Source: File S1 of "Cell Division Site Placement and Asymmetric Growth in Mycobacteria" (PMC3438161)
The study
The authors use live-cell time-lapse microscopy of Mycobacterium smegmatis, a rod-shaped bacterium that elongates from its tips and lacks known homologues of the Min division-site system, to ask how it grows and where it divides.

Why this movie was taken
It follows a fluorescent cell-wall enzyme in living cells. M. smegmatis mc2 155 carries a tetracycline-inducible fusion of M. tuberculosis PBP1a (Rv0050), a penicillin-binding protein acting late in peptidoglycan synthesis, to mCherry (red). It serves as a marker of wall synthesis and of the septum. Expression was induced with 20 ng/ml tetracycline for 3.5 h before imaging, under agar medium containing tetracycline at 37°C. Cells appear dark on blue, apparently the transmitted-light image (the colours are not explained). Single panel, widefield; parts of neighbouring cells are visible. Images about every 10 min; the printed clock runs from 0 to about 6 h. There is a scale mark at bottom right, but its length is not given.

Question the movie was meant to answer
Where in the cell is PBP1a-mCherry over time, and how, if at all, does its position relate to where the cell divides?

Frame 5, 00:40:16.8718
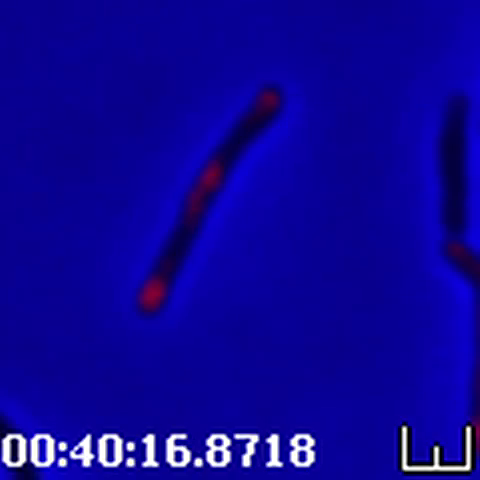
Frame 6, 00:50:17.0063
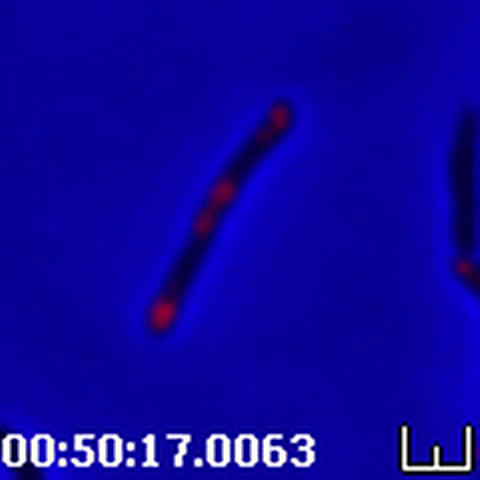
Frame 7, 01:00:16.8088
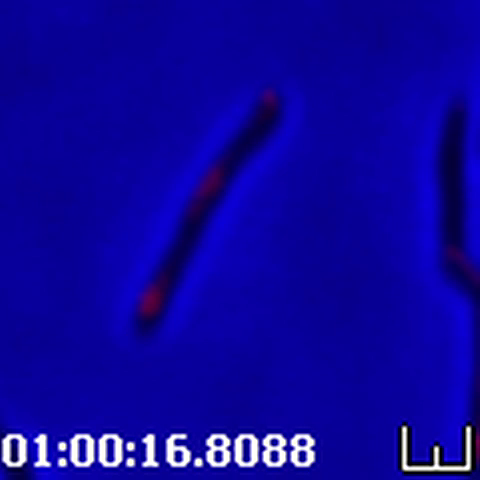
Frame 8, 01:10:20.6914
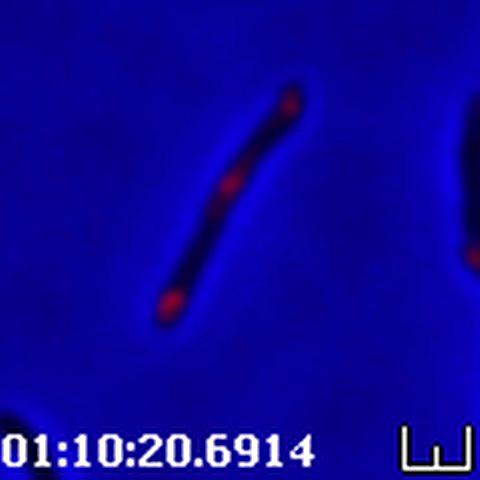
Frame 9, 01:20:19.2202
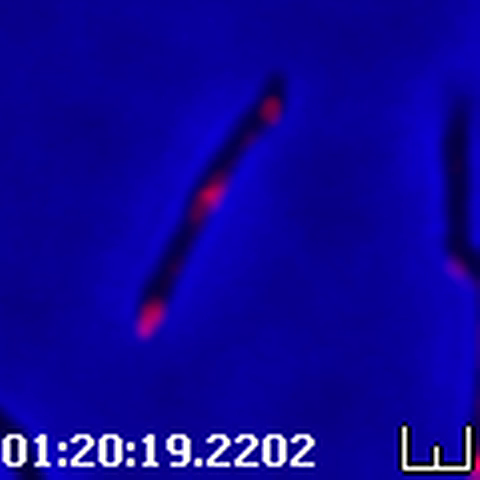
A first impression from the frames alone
PBP1a occupies the future division site for hours, through near-doubling of the cell. Seen: from about 00:40 a PBP1a-mCherry cluster keeps returning to one place 42–46% of the way from the initially weaker pole. From 01:50 it outshines both poles, and the outline becomes kinked and stepped exactly there between 05:00 and 05:20. No constriction is visible beforehand. Known: PBP1a acts late in peptidoglycan synthesis, so it would be expected mainly once septal wall is being made. Inference: either septal synthesis is very long in this cell, or the enzyme is parked at a pre-selected site well before it works there. Excess fusion protein could also prolong the stay.

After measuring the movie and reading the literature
Wall-building enzyme marks division site hours ahead
In a growing mycobacterium, a fluorescent wall-building enzyme gathers near the middle and stays there for three and a half hours or more while the cell lengthens, until the cell outline steps at that spot; the source paper already reports this delay and shows this very cell.

What could not be tested comes first. These movies carry no FtsZ, membrane or wall-label signal, so they cannot say when septal wall is made, and all cells shown induce extra PBP1a. I also tried to show that the spot is fixed to the side wall and failed: in 19 frames, distance from a bend is no more constant than fractional position, and in S3 the distance rose from about 116 to 131 px.

What is seen is clear. In its first hour the central red signal is faint, sometimes double, and moves from 0.57 to about 0.4 of cell length. In all 27 frames from 01:10 to 05:30 it lies at 0.41-0.47 from the initially weaker pole. In all 25 frames from 01:50 it is brighter than either pole, although later frames are clipped and one pole leaves the field. The cell lengthens 1.8-fold from 00:40 to 04:50, or 1.5-fold from 01:50. No waist is measurable beforehand, within the limits of a threshold width. A step appears at the spot at 05:10-05:20 and bulges on both sides by 06:00. Separation is not filmed. The start is better put at 01:10-01:40 than at 00:40.

A central spot held for more than an hour and a half is present in 4 of 4 cells. The full sequence, spot then outline step at the same place, is seen in 2 of 4 (this cell and S4); S2 and S3 end undivided, S3 after at least four hours.

So the cluster marks the future division site well ahead of visible division. Whether the enzyme is slowly building septum or is parked stays open. I favour a long interval between septum assembly and visible separation, perhaps lengthened by excess enzyme: over-produced PonA1, the same protein, disturbs pole formation in this species. Against that, the authors report normal growth, and S4 shows no evident two-sided bulge.

The source paper already contains the finding. Fig. 3A is this cell, with the settled spot at 01:40 and the outline change at 05:20. The legend gives 160 minutes from condensation to visible invagination (n = 10), the Discussion says nearly three hours, and Fig. 3C plots extent at placement and at division for 23 cells. The authors state that the order of PBP1a and FtsZ arrival is unknown. Left over are this cell's longer lead, about 220 minutes, and its stepped rather than cleanly pinched end point.

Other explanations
1. Parking: PBP1a waits at a pre-chosen site well before it builds septal wall. For: early diffuse, split patch and no visible constriction for hours. Against: a flat septum can be built inside an unconstricted wall, so lack of narrowing does not mean lack of synthesis. About 0.25; not separable here.
2. Excess fusion protein prolongs the stay or delays division. For: inducible extra copy; VanBODIPY loses its foci in induced cells; PonA1 over-production makes ectopic poles and slows growth (PMC4483258); the outline here bulges rather than simply pinches. Against: the authors report normal growth, and PMC2912383 reports a similar PBP1-RFP fusion as non-toxic; S4 ends in a step without an evident two-sided bulge. Can act alongside either account; about 0.4 that it adds materially.
3. Focus, bleaching or display artefact. Against: position is stable while brightness flickers; signal rises rather than fades. Under 0.03.
4. Chance patch unrelated to division. Against: step at the spot in this cell and in S4, with 0 cells stepping elsewhere in the centre. Under 0.05.

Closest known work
Nearest: PMC3438161 (source, opened): same cell, same claim, quantified. Left over: only this cell's longer lead and its stepped, bulging end point.
PMC2912383 (opened, passages): M. tuberculosis PBP1-RFP in M. smegmatis at poles and septa, static; narrow septa lack it, larger ones have it; no timing in the passages read.
PMC4483258 (opened, passages): PonA1 (Rv0050) over-production gives ectopic poles; PonA1-RFP marks a pole before it splits; chromosomally tagged PonA1 also at pole and mid-cell. Poles, not a long stay at the septum.
PMC4016276 (opened, passages): FAS-II enzymes and MmpL3 at the septum position before division in time-lapse; different proteins.
PMC6007833 (opened, passages): ParA/ParB time-lapse; no PBP timing.
Atomic-force work on early division-site selection was searched for but not retrieved, so not used.

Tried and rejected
A claim that the spot is fixed to the side wall, drafted from a peak-curvature bend finder that failed in 4 of 20 frames and a poorly fitting angle registration, was withdrawn. A two-line bend fit on all frames gave equal residuals for wall-fixed and constant-fraction models in the main movie (SD 4.7 and 4.6 px, 19 frames; one edge-touching frame excluded), and in S3 favoured constant fraction (SD 8.8 and 6.2 px, 20 frames), although pole cropping and focus affect late S3 frames. The reader's 42-46% from 00:40 is slightly generous: 0.38-0.46 in frames 5-11. Lengths after frame 30 are unreliable because a pole leaves the field, and frames 27-28 are overlong or poorly traced. In other2 frame 17, other3 frames 19 and 24 and other4 frames 3, 10 and 31 the tracker took a neighbour or another spot; S2 frames 29-31 merge with a neighbour; all ignored.

